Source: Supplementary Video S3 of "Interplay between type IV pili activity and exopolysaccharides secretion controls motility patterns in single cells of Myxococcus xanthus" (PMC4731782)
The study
The authors film isolated M. xanthus cells on polystyrene under 1% methylcellulose, where single cells can move by extending and retracting type IV pili. They compare wild type (DK1622), an EPS overproducer (DK3088, stk) and an EPS-deficient mutant (SW504, ΔdifA).

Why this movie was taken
It appears to be one of the representative single-cell recordings behind the pole-tracking figure. The caption gives only a number and the frames carry no label, so the strain is unsure; by figure order it may be SW504. Single panel, transmitted-light greyscale, no fluorescence; cells are dark rods on a pale background. Blue and green dots are overlaid on the two ends (poles) of the tracked cell; they are tracking marks, not stains. Other, unmarked cells may be in view. The methods give one image every 10 s; 182 frames would be about 30 min. No clock or scale bar.

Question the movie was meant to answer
How does an isolated cell move over the surface, in speed, direction relative to its long axis, and orientation?

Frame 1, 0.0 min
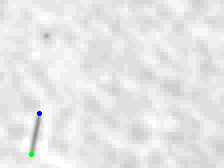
The system is a single Myxococcus xanthus cell, a flexible, Gram-negative rod usually several micrometres long, on polystyrene under viscous methylcellulose. From other work, type IV pili assemble at the leading pole. PilB extends each pilus by adding pilin subunits, its tip sticks to a surface or to EPS, and PilT drives the disassembly that reels it in, pulling the cell forward. The cell can reverse by moving the active pilus machinery to the opposite pole (PMC7519303). EPS can anchor pili and trigger their retraction, and it may also glue the cell body to the surface. Pilin also binds polystyrene directly, so in this assay cells without EPS still move singly, whereas cells without pili lose rapid motility (PMC3016331). Methylcellulose probably helps by holding the cell near the plastic. The strain cannot be read from the cell: it may be ΔdifA, which lacks most EPS, but the EPS overproducer is at least as possible, because the study's movies form three pairs of recording and track plot and this is the second recording.

At this moment the cell appears to lie flat: its body is straight, and its full length is visible between the two tracked poles. No neighbour touches it, so any later movement should not come from cell-cell pulling. The pili are too thin to see here, and one frame cannot show which pole leads, or whether the cell is moving at all.

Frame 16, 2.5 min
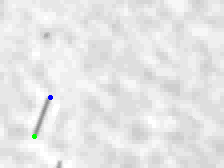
The cell is now crawling lengthwise with the blue-marked pole in front, covering a bit under half a body length in 2.5 min, which would be around 1 µm/min for a typical-sized cell. It has not reversed. Around 1.0 min the front swings sideways by about 17% of a body length, turning the axis about 11°, and within the next 20 s swings back, while the rear hardly moves sideways. After about 2.3 min the front veers to the same side as that return swing while the rear keeps moving forward, so the body ends turned by roughly 10° overall.

That pattern fits pili at the leading pole attaching ahead or off to one side and retracting, with the rear following. The swings probably mean the front of the body is only loosely held. Gliding motility could also drive slow lengthwise travel, but it explains the side-to-side swings less well; thermal motion could add to the swing that cancels itself.

A second cell has entered from behind, its visible tip advancing in much the same direction. The stationary debris argues against stage drift, but a weak flow carrying both cells is not excluded. The two cells do not touch, though pili too thin to see might span the gap.

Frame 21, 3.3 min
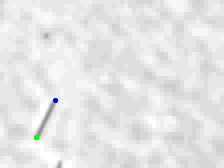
The cell has stopped advancing and is now turning and slipping sideways. For about the first 20 s both poles only jitter. From about 2.8 min the blue-marked front pole swings to one side by roughly a tenth of a body length, while the rear shifts less than half as far in the same direction. The axis turns about 5° overall, and net movement along it is close to zero.

The unequal shift suggests a force acting near the front pole, probably from a pilus attached off to the side. The rear yields too, so it does not look like a fixed pivot. Weak adhesion would allow this, and low EPS is one possible reason, but one cell of uncertain strain cannot show that. Broadside slip is hard to explain by gliding alone.

The second cell's visible tip hardly moves, which weakens the idea of a shared flow, although local fluid or thermal motion could contribute. There is no clear reversal; the leading pole has simply lost its forward progress.

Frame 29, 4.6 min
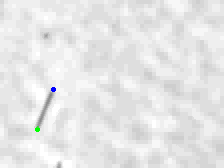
The cell has resumed crawling lengthwise with the same pole leading, so the earlier stall was a pause, not the start of a reversal. It advances about a fifth of a body length in 1.3 min, close to its earlier average speed. Progress is slow until about 4.0 min, then roughly twice as fast.

For most of the interval both poles advance together and the axis holds within a few degrees. Pili at the front are probably attached nearly straight ahead, though gliding could produce this phase equally well. In the last 10 s the body slips sideways: the front shifts by about 13% of a body length across the axis but only about 5% forward, the rear shifts less, and the axis turns about 3-5°, against the direction of the turn before 3.3 min. A pilus retracting off to one side, or the sudden release of an adhesion near the front, could do this.

The second cell's tip stays nearly still as the tracked cell moves away, further weakening the case for shared flow and arguing against a pull from that neighbour.

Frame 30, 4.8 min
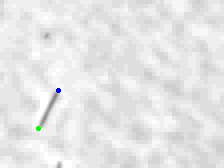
The cell swings back, almost exactly undoing the sideways slip it made 10 s earlier. The blue-marked front pole moves roughly a tenth of a body length, almost all of it across the long axis, and the body returns to within about 1° of its heading before that slip. Across the two steps together it has gained only about 5% of a body length forward.

The body stays straight and slips as well as turns: its centre moves sideways nearly as far as the front, and the axis turns only about 3-6°. This looks like a loosely held rod pulled or rocked to one side and back, with no clear hinge at the rear. A brief off-axis pull by a front pilus followed by its release would fit, since pili can shorten by about a micrometre per second in other work. Recoil after an adhesion releases, or thermal rocking, could also return the cell so closely to its starting line.

The second cell's tip stays put, so shared flow is again unlikely.

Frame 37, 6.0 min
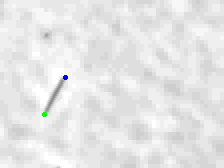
The cell moves in bursts, with the same blue-marked pole leading and no reversal. Within about 10 s it lurches forward by a fifth of a body length, more than half of this interval's advance, straight out of the preceding sideways swing and without a stall before it. The rear gains more than the front in that step, and the front catches up within the next 10 s. The brief apparent shortening probably reflects a slight tilt or imprecise pole marks, so it does not show a rear adhesion letting go. The surge fits known pilus retraction speeds.

From 5.1 to 5.5 min the front swings sideways, turning the axis about 10° while the rear hardly moves, and most of that turn is undone in the next 10 s. The cell makes almost no headway from 5.3 to 5.8 min, perhaps while pili extend and seek new anchors. In the last 10 s both ends move forward by a little under a tenth of a body length, and the front also moves sideways by about as much, turning the axis by about 5-7°. This fits an off-axis pull without a fixed rear hinge.

The second cell's tip stays put during the lurch and later withdraws, making a shared flow or a pull from it unlikely. Whether it reversed or turned is unclear.

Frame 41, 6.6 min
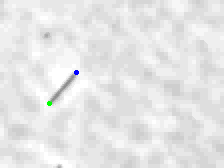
The cell turns and then crawls along its new axis, so an early swing at the blue-marked front pole steers the later advance. In the first 10 s the front moves sideways by roughly 5% of a body length while the rear shifts slightly the opposite way. The body turns about 5-6° around a point inside its length, as expected for a weakly held rod pulled at one end.

After about 10 s of near rest, the cell covers almost a quarter of a body length in 20 s, with the same pole leading. Both poles first advance nearly straight, then the front veers again and the total turn reaches about 11-13°. Pili retracting one after another, first off-axis and then more nearly ahead, would fit this sequence. Gliding could explain the straight step but not the opposing swings. The second cell's tip barely moves at the edge of view, so shared flow remains unlikely.

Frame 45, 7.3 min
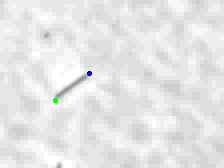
The cell steers and advances together, with the same blue-marked pole leading. Over about 40 s the front travels nearly a third of a body length, roughly twice as far as the rear, and the body turns about 10° without visibly bending. The turning comes mostly in two 10 s steps, near 7.0 and 7.3 min, when the front veers sideways by about a tenth of a body length. Between them the front nearly pauses while the rear creeps forward.

This fits successive off-axis pilus retractions, perhaps with a brief gap while new pili attach. The rear slides mainly along the body axis instead of swinging backward as it did at the start of the previous interval. Something there probably resists sideways slip while still letting the body slide lengthwise, so this looks like friction or weak adhesion, not a fixed anchor. Gliding could add to the forward travel, but it would not readily explain the front's sidesteps.

The second cell's tip advances only slightly and in a different direction, so shared flow remains unlikely.

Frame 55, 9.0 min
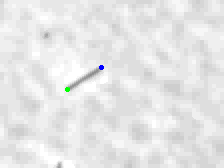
The cell turns almost in place and then surges forward, with the same blue-marked pole leading. From 7.3 to 8.1 min it makes almost no net advance. The front swings to one side, the rear swings the other way, and the axis turns about 7°. By 8.5 min the total turn reaches about 16° as the front edges ahead. This pivoting inside the body's length means the rear is no longer resisting sideways slip as it seemed to just before, so that grip was probably weak and short-lived.

The front then swings back, and between 8.6 and 9.0 min the cell advances nearly a quarter of a body length, most of this interval's progress. The rear slides forward along the axis while the front moves both forward and sideways, undoing roughly two-thirds of the turn. Successive pili attached on opposite sides of the heading probably cause this zigzag, although elastic recoil could start the return swing. Thermal motion could add to the turning but is unlikely to produce the surge.

The second cell's tip stays put, so shared flow remains unlikely.

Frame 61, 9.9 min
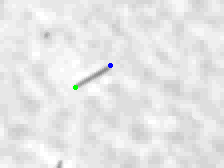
The cell makes small forward steps without a large burst, and the same blue-marked pole still leads. It covers about a fifth of a body length in roughly a minute, close to its earlier average pace. In the first 10 s the front moves forward and to one side while the rear slides nearly along the axis, turning the body about 4°. After a brief near-stall, both poles creep ahead. The front then pauses as the rear slips sideways slightly, so the axis ends within about 1° of where it began.

The body has nevertheless shifted sideways by a little under a tenth of its length, because front and rear moved to the same side at different times. Pili pulling slightly off-axis, with a weakly held rear later relaxing into line, would fit this. Gliding could contribute to the steady creep but not easily to the sideways slip. The final rear shift is small enough that thermal motion or tracking error could contribute.

The second cell's tip barely moves, so a shared flow remains unlikely.

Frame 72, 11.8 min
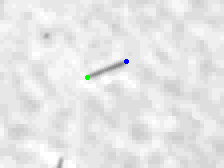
The cell pauses, then turns and speeds up together, with the same blue-marked pole leading. Until about 10.6 min both poles only jitter, so productive pulling has probably lapsed while pili find new anchors. The cell then advances nearly 40% of a body length, at about twice its earlier average pace.

From 10.6 to 11.4 min the front veers to one side while the rear swings about as far to the other, by roughly a tenth of a body length each, turning the axis about 12° during the advance. An off-axis pilus pull would fit, but on an evenly held rod it should move the front sideways about twice as far as the rear. Weak adhesion toward the front, or a loose rear pushed by thermal motion or local fluid, may add to the swing. By 11.8 min both poles slide forward and the axis swings back about 3°, suggesting a pull from a different angle.

The second cell's tip edges forward only slightly, so shared flow remains unlikely.

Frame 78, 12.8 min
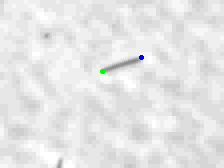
The cell advances quickly and almost along its own axis, interrupted by one brief sideways swing, with the same blue-marked pole leading. It covers nearly 40% of a body length in about 1 min, roughly twice its long-run pace. Most of the early advance comes from 11.9 to 12.3 min, when both poles move forward with only a few degrees of wobble, as pulling nearly straight ahead would produce, though gliding could contribute.

By 12.6 min the front has swung sideways by about a tenth of a body length and slipped slightly back, while the rear shifts the opposite way by less than half as much, turning the body about 8°. That ratio fits an off-axis force at the front of a loosely held rod. Within the next 10 s the swing is undone as the cell lurches forward by about 15% of a body length. One pilus may have let go as another, anchored ahead, retracted. The backward slip is too small and brief to count as a reversal.

The second cell's tip barely moves, so shared flow remains unlikely.

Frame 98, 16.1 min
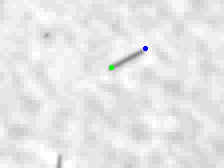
The cell loses most of its forward drive and spends the interval steering, with the blue-marked pole still in front and no reversal. It advances only about a fifth of a body length in 3.3 min, roughly a quarter of its earlier average pace, and mostly before 13.9 min. Between 13.3 and 13.9 min the front swings sideways by about a sixth of a body length while the rear shifts slightly the other way, turning the axis about 11-15°, as an off-axis pull on a loosely held rod would do.

From 13.9 to 16.1 min the front works its way back by about a quarter of a body length, turning the axis about 16-18°, while the rear stays nearly in place. The return is not smooth: around 15.7 min the front jumps about 12% of a body length the other way and is back within the next 10 s, swinging the axis about 7° each way. The still rear suggests renewed weak adhesion there. Repeated short pulls, or pulling against adhesion, would fit this slow drift with quick steps on top; thermal rocking could account for the swing that cancels.

The second cell's tip edges forward only slightly, giving no sign of shared flow.

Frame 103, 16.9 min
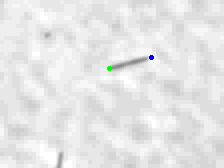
The cell keeps steering without advancing, pivoting near its rear with the blue-marked pole still in front. The front sweeps sideways by about a quarter of a body length in 50 s, turning the axis about 14°, while the rear shows no clear movement beyond tracking error. The apparent lengthening is too fast for growth and mostly reflects where the pole marks sit on the blurred ends.

The turn has two phases: roughly 5° of slow, uneven drift until 16.7 min, then about 10° within the next 10 s. A free rod pulled at its front should swing its rear the other way, so the still rear strengthens the case for local adhesion there. The fast step could come from one off-axis pilus retraction, or from an adhesion near the front letting go under tension. Thermal turning could explain the slow drift.

The second cell's tip edges forward slightly, giving no sign of a flow that would turn the tracked cell.

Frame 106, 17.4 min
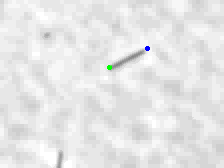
The cell still spends its effort on steering and makes no net advance. The blue-marked front pole swings almost entirely sideways by nearly a quarter of a body length, turning the straight body about 12° in 30 s. The rear ends within a few percent of a body length of where it began, about as much as tracking error. A pivot near the rear has now lasted, on and off, since about 13.9 min, much longer than earlier rear holds, so local adhesion there probably prevents forward crawling while the front remains free to swing.

The turn comes in two steps of about 6°, each within 10 s, separated by about 10 s in which the axis hardly rotates. Two off-axis pilus pulls, with a gap for reattachment, would fit, as would one pull working against adhesion that yields in stages. Thermal motion of a rod held at one end could also contribute, because there is no advance here to mark active pulling.

The second cell's tip barely moves, giving no sign of shared flow.

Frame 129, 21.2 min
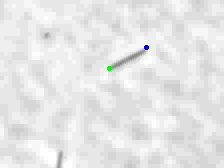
The cell stays pinned near its rear and only rocks, making no net advance for almost 4 min, its longest stall so far. The rear pole stays put within tracking error, so the local adhesion inferred since about 13.9 min probably still holds and blocks crawling. The blue-marked front remains free. It swings about 5-7° one way within the first 10 s, then about 12° back by 18.4 min, and rests there until about 19.2 min. By 19.9 min it has swung about 15° the first way again, moving a quarter of a body length, with more than half of that turn in one 10 s step. It returns roughly 7° by 20.6 min and then settles within a few degrees of its 17.4 min heading.

Because these swings cancel, pili pulling on alternate sides are no longer the clear favourite. Thermal rocking of a tethered rod, even in viscous methylcellulose, could explain much of this, and perhaps part of the earlier turning near a still rear. Pilus tension that never exceeds the rear adhesion also fits, especially for the sudden step after a rest. No reversal is visible, although pili at the rear cannot be excluded as the tether. The second cell's tip barely moves, giving no sign of shared flow.

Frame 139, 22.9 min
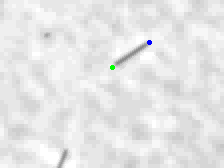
The cell begins to creep forward again, with the same blue-marked pole leading, so the grip near its rear is probably loosening. Until about 21.7 min both poles only jitter. By 22.0 min the front edges ahead while the rear follows only slightly. By 22.4 min the front has swung sideways by about a tenth of a body length, turning the axis about 6° around a nearly still rear, much like the earlier tethered swings.

By 22.9 min both ends have moved forward along the new heading. The visible rear of the body now lies ahead of its pole mark, so the mark understates its advance. The net gain is only about a tenth of a body length, but thermal rocking about a fixed tether would not shift both ends forward. Pilus tension gradually overcoming the rear adhesion fits best, though gliding could add to the creep.

The second cell's visible end swings widely the opposite way, then partly back, so a shared flow is unlikely.

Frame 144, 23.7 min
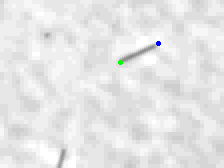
The cell is crawling again with the same blue-marked pole leading, so the hold near its rear has weakened further, though not vanished. It advances about 15% of a body length in 50 s, allowing for the earlier lag of the rear mark. That is close to its pace before the long stall.

By 23.2 min the front has moved forward by nearly a tenth of a body length and swung about 2-4° one way, with the rear following by less. Within the next 10 s the axis swings about 7° back around a nearly still rear. Both ends then creep forward again, and the axis finishes 5-10° from its starting heading. The rear slides mostly lengthwise with little sideways slip, which suggests weak adhesion or friction that yields along the body.

An off-axis pilus pull followed by one more nearly ahead would fit, although thermal rocking could cause the opposing swings and gliding could aid the creep. The second cell's tip shifts slightly the opposite way, so shared flow remains unlikely.

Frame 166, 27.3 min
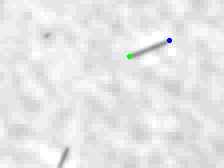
The cell keeps crawling with the blue-marked pole leading, and its rear no longer behaves like a hinge. By 24.4 min the rear has swung sideways by nearly a tenth of a body length while the front moved about half as far the other way, turning the axis about 8°. The hold that dominated the long stall has therefore probably let go, or shifted toward the front. A pull at the front alone should move the front more, so thermal motion or relaxation of the freed rear likely contributes.

The front then swings partly back. About half of the roughly quarter-body-length advance comes between 24.9 and 25.5 min, when both visible ends move forward. Slower creep follows, with only a few degrees of wobble. The overall pace is less than half the early rate, fitting occasional productive pilus pulls against remaining friction, though gliding could sustain the creep.

The second cell tilts slightly, mostly before this surge, so shared flow remains unlikely.

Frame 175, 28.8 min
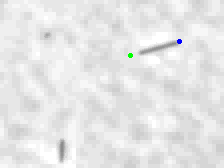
The cell stalls for over a minute, then lurches forward with the same blue-marked pole leading. Until 28.7 min both ends mostly jitter and the axis rocks by only a few degrees. Within the next 10 s the front and the visible rear each move about a fifth of a body length, at least five times the early average pace. The rear's tracking mark is left behind, so the apparent gap is not stretching.

Pilus tension probably built at the front until a remaining adhesion gave way. One or more pili pulling nearly straight ahead would fit, since the rear slides along the axis and the body turns only about 3-4° during the surge. Gliding alone explains a stall and sudden jump less well.

The second cell's whole body is now in view and looks little more than half as long, so it is either shorter or partly tilted off the surface. It has advanced over the interval. Just before the lurch, while the tracked cell is still, its front end swings about 33° within 10 s around a nearly fixed far end. During the lurch it swings about 19° back, its tip moving much the same way as the tracked cell. A shared local push in that one step is therefore not excluded, but the larger swing without any motion of the tracked cell argues against a common flow.

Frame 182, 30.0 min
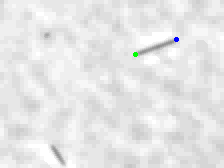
The cell stops advancing and slips slightly back, so it does not hold all the ground won in the lurch. Until 29.2 min the front stays put. By 29.5 min both ends have moved backward by a little under a tenth of a body length and the axis has turned about 3-4°. The cell then keeps that position until 30.0 min, a more lasting retreat than the earlier one-frame slips.

A front pilus probably detached, letting strained adhesions or the surrounding methylcellulose pull the body back. Pili becoming active at the rear pole could also do this, but a brief step without continued travel is too little to call a reversal. Thermal slip of a loosely held cell is possible too.

The second cell swings over 40° about its nearly fixed far end by 29.2 min, then partly back, as expected if it is tethered there. Its free tip hardly moves during most of the tracked cell's slip, so shared flow remains unlikely.

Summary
This *M. xanthus* rod crawls singly, probably by extending type IV pili at its leading pole, anchoring them and retracting them, although no pili are visible and gliding could contribute. In this assay other work found that cells without pili lose rapid motility, while cells without EPS keep it (PMC3016331). Adhesion along the body probably decides whether each pull moves the cell, swings its front or does nothing.

The blue-marked pole leads throughout. The cell covers about one body length by 6.0 min, including a lurch after 4.8 min, and about 1.4 more by 11.8 min while its axis swings around by about 40°. Brief pauses and sideways swings of the front interrupt this advance.

After a fast run to 12.8 min, progress falls. From about 13.9 to 22 min the rear hardly moves and the front swings from side to side, so the rear is probably held. Creeping resumes by 22.9 min, the cell lurches by 28.8 min, and it slips slightly back by 29.5 min. The net displacement is about 3.5 body lengths.

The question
The movie answers partly. The cell moves in bursts, averaging about 0.2 body lengths per minute to 11.8 min and 0.07 afterward. If it is 5-7 µm long, that is roughly 1-1.4 and then 0.35-0.5 µm/min; there is no scale bar. Earlier work counted only cells above 1 µm/min as rapidly motile here (PMC3016331), so the later creep alone would not identify pili as the motor.

Its longer-range travel is mostly lengthwise and follows the turning axis, as the 0.0, 6.0, 11.8 and 30.0 min frames show. Over tens of seconds the front often moves sideways (2.8-3.3, 4.8, 16.9-17.4 min). The axis turns about 60° overall, nearly all by 11.8 min. One cell of uncertain strain, with invisible pili, cannot show the effect of EPS or prove the motor.

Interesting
1. The cell lurches about a fifth of its length within 10 s twice (after 4.8 min and at 28.7-28.8 min). Only the second follows a stall, and the long rear-held stall ends in slow creeping. Tension released when an adhesion or pilus lets go may drive the second lurch; *Pseudomonas* makes similar fast "slingshots" between slow pulls (PMC4263163). I am moderately confident that motion is in steps, less so in stick-slip or the adhesive. Faster imaging of labelled pili, with EPS staining and adhesion imaging, in *pilA* and gliding mutants would test this.

2. No sustained reversal occurs in 30 min, although reversals about every 12 min are taken as typical (PMC10803039). A cell tracked in the study's Video S1 changes direction clearly about four times over a similar number of frames. If conditions match, methylcellulose alone is unlikely to block switching; strain, cell-to-cell variation or chance remain. The observation is firm for this cell; the cause is unknown. Many tracks across strains and *frz* mutants, with labelled polarity proteins such as MglA, would test it.

3. The second cell swings nearly 60° about its far end between 28.5 and 29.2 min, including about 33° in 10 s while the tracked cell is still. The tracked cell rocked about its rear earlier. Polar tethering may be common: cells attached at one end with the body lifted are described in this assay (PMC3016331). My confidence is low, since this cell may be tilted and thermal motion could drive the swing. Comparing swing statistics in pilus-less and EPS-deficient cells would help.

